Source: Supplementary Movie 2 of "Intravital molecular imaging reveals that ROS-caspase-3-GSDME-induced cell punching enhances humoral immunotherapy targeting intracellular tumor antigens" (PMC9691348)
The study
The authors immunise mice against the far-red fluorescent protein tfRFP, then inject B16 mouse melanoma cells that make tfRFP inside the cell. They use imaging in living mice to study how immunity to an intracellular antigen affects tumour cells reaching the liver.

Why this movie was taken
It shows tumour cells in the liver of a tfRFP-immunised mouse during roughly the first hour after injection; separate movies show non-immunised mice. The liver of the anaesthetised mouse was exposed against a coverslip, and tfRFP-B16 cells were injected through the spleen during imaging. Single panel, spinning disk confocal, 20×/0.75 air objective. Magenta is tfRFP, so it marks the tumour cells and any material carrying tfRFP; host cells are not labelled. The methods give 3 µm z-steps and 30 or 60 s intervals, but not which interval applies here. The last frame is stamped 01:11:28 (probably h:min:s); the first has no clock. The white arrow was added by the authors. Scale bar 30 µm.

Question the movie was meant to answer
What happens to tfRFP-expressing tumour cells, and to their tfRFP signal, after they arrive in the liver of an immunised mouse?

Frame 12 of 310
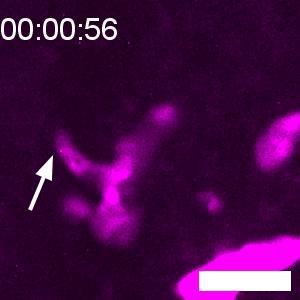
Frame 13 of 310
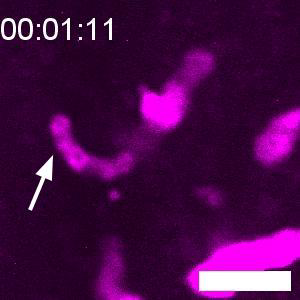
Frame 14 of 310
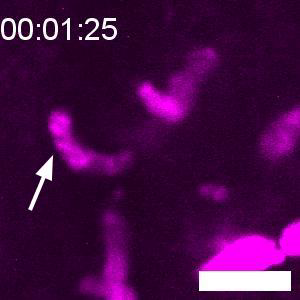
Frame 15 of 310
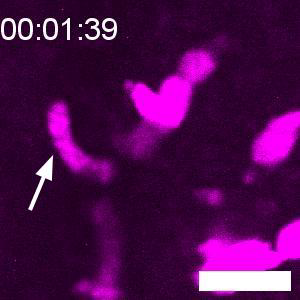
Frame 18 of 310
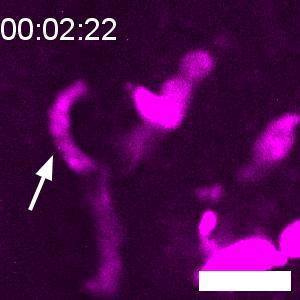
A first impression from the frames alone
The cell that beads had come from a branched mass that split minutes earlier, so it may be a torn or anucleate piece. The branched tfRFP figure at 0:56 separates by 1:11 into the curved limb and other pieces. The limb stays evenly filled for about two minutes before it becomes lumpy and then granular. Mechanical tearing followed by imperfect resealing could have made it vulnerable. Intravital work in lung has shown arrested tumour cells shedding cytoplasts, so the arrowed object need not be a whole cell. This would explain why break-up is selective in an animal where all cells face the same immunity.

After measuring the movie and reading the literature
Beading tumour cell had parted from a clump
Minutes before one tumour cell in an immunised mouse's liver broke into bright beads, it parted from a branched clump, but the clump looks more like several cells separating, and whether the beading cell was a torn or nucleus-free piece could not be tested here.

A tumour cell arriving in the liver must squeeze through branching sinusoids narrower than itself. The question is whether the one cell that crumbles into beads here had first been torn from something larger. What cannot be tested comes first: the movie has no nuclear, membrane or calcium label, so a missing nucleus or a poorly sealed tear is neither shown nor excluded.

What is seen, in one event: at 0:56 a branched tfRFP figure spans the branch point. One frame later its bright lower bridge is gone, leaving a droplet that vanishes within two frames. The link to the upper-right piece lasts until 1:25 to 1:39, so the stated time holds for one link only. The limb stays smooth for about two minutes, shows a nub at 2:36, and turns granular along its length at 3:33 to 3:47.

Several measurements favour cells parting over one cell tearing. The upper-right piece gains six-fold signal in the next frame and the limb nearly triples by 1:39, so this was not a closed mass being shared out, though focus shifts add to the rise. Beading does not spread from the broken end. Of three pieces, one beads; one persists to 71 min and one fades. A z-scan of moving cells could also draw false connections.

Other measurements lean the other way or decide nothing. The limb has a third to a half of the persisting cell's crude volume, which allows a large fragment. Its low end, nearest the split, is the roughest before beading. The leak test fails as a test, because control pieces range from -37% to +41% while the limb loses 34%. In Movie S7, the only other cell I followed to beading shows no split from 1:20 on, but its arrival is caught in a single earlier frame with a different arrangement. So a visible split preceded beading in one of two cells. In non-immunised Movie S3 a branch-point mass also necks, giving slow, coarse pieces.

The paper's Figure 3E shows this field from 3:18 and omits the split; Figure 6F shows the S7 field without marking one. Its text suggests shear only for larger particles and cell loss in non-immunised mice. Clusters parting at capillary branches and nucleus-free pieces shed there, including by B16F10, are known from devices.

I conclude that a real separation, not plotted by the authors, preceded beading in one cell, most likely (about 65%) cells parting at a branch. That it caused the beading is untested.

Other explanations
1) First reader's reading, a torn or anucleate piece that resealed poorly: about 14%. For: bridge lost within 14 s, droplet, small volume, slightly rougher low end. Against: granulation appears along the whole limb in one or two frames, strongest in the middle rather than spreading from the broken end; two other pieces from the same figure do not bead. Inconclusive: leakage. The limb loses 13% over frames 15-22, when the other pieces lose 46% and 35% and gain 6%, so no selective loss is seen but the controls disagree.
2) Moving-cell composite: methods give z-scanning at 3 µm steps, so moving cells could be recorded as falsely joined at frame 12. About 14%, and it may coexist with the best explanation. Against: limb-to-upper-right continuity persists in frame 13. How the stack was displayed is not known.
3) Renewed contact with the lower limb (frames 20-27) is the trigger: about 5%. Against: the lower limb is unharmed and granulation is not confined to the contact.
4) A host cell tears the limb, as Kupffer cells do to antibody-coated iNKT cells (PMC5585239, a check, abstract only): about 2%. Host cells are unlabelled; granulation appears along the whole limb.

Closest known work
Nearest: PMC13197843 (opened in part): tumour clusters dissociate at capillary bifurcations in microfluidic devices, with some death after transit. Same: a multi-part mass parting at a branch. Differs: in vitro, breast cancer cells, no immunity, no beading.
PMC12376581 (opened in part): cells including B16F10 shed Hoechst-negative fragments of 1.17-11.32 µm (mean 4.9 µm) at bifurcations within seconds; most stay viable, some lyse after shedding. Same: nucleus-free pieces torn at branches. Differs: in vitro, and this limb sits at or above the top of that size range.
PMC9691348 (source, opened): microparticles in immunised mice, shear suggested for larger particles in non-immunised mice.
PMC2364062 (opened in part): tumour cells trapped at sinusoid entrances; no splitting or beading in the passages seen.
PMC5585239 (abstract only): Kupffer cells fragment antibody-coated iNKT cells; different agent and target.
The lung intravital cytoplast paper was not found in the searchable set and not opened; I rely on the source paper's description of it.
Left as new: one in vivo sequence of parting at a sinusoid branch followed by granular beading of one of three pieces.

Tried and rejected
Duplicate frames: none. Signal conservation as proof of one mass dividing: the sum rises, but saturation and focus shifts prevent a strict budget. Beading wave from the broken end: not seen at 14 s, though the low end was already the roughest. Leak from an unsealed end: inconclusive because control cells range from -37% to +41% over the same frames; my earlier use of one neighbour was too favourable. Volume as a test for a nucleus: inconclusive. S7 as a clean no-split case: weakened by its frame 4 to 5 rearrangement and by a gain in projected area, 129 to 219 µm² over frames 7-11. S7 granularity score was blunted by saturation (0.13-0.21), so its beading time is read from frames. Upper-right piece has a few faint puncta later (1-3 per frame from frame 62), so it is not perfectly smooth. A guessed PMC id was an unrelated article.

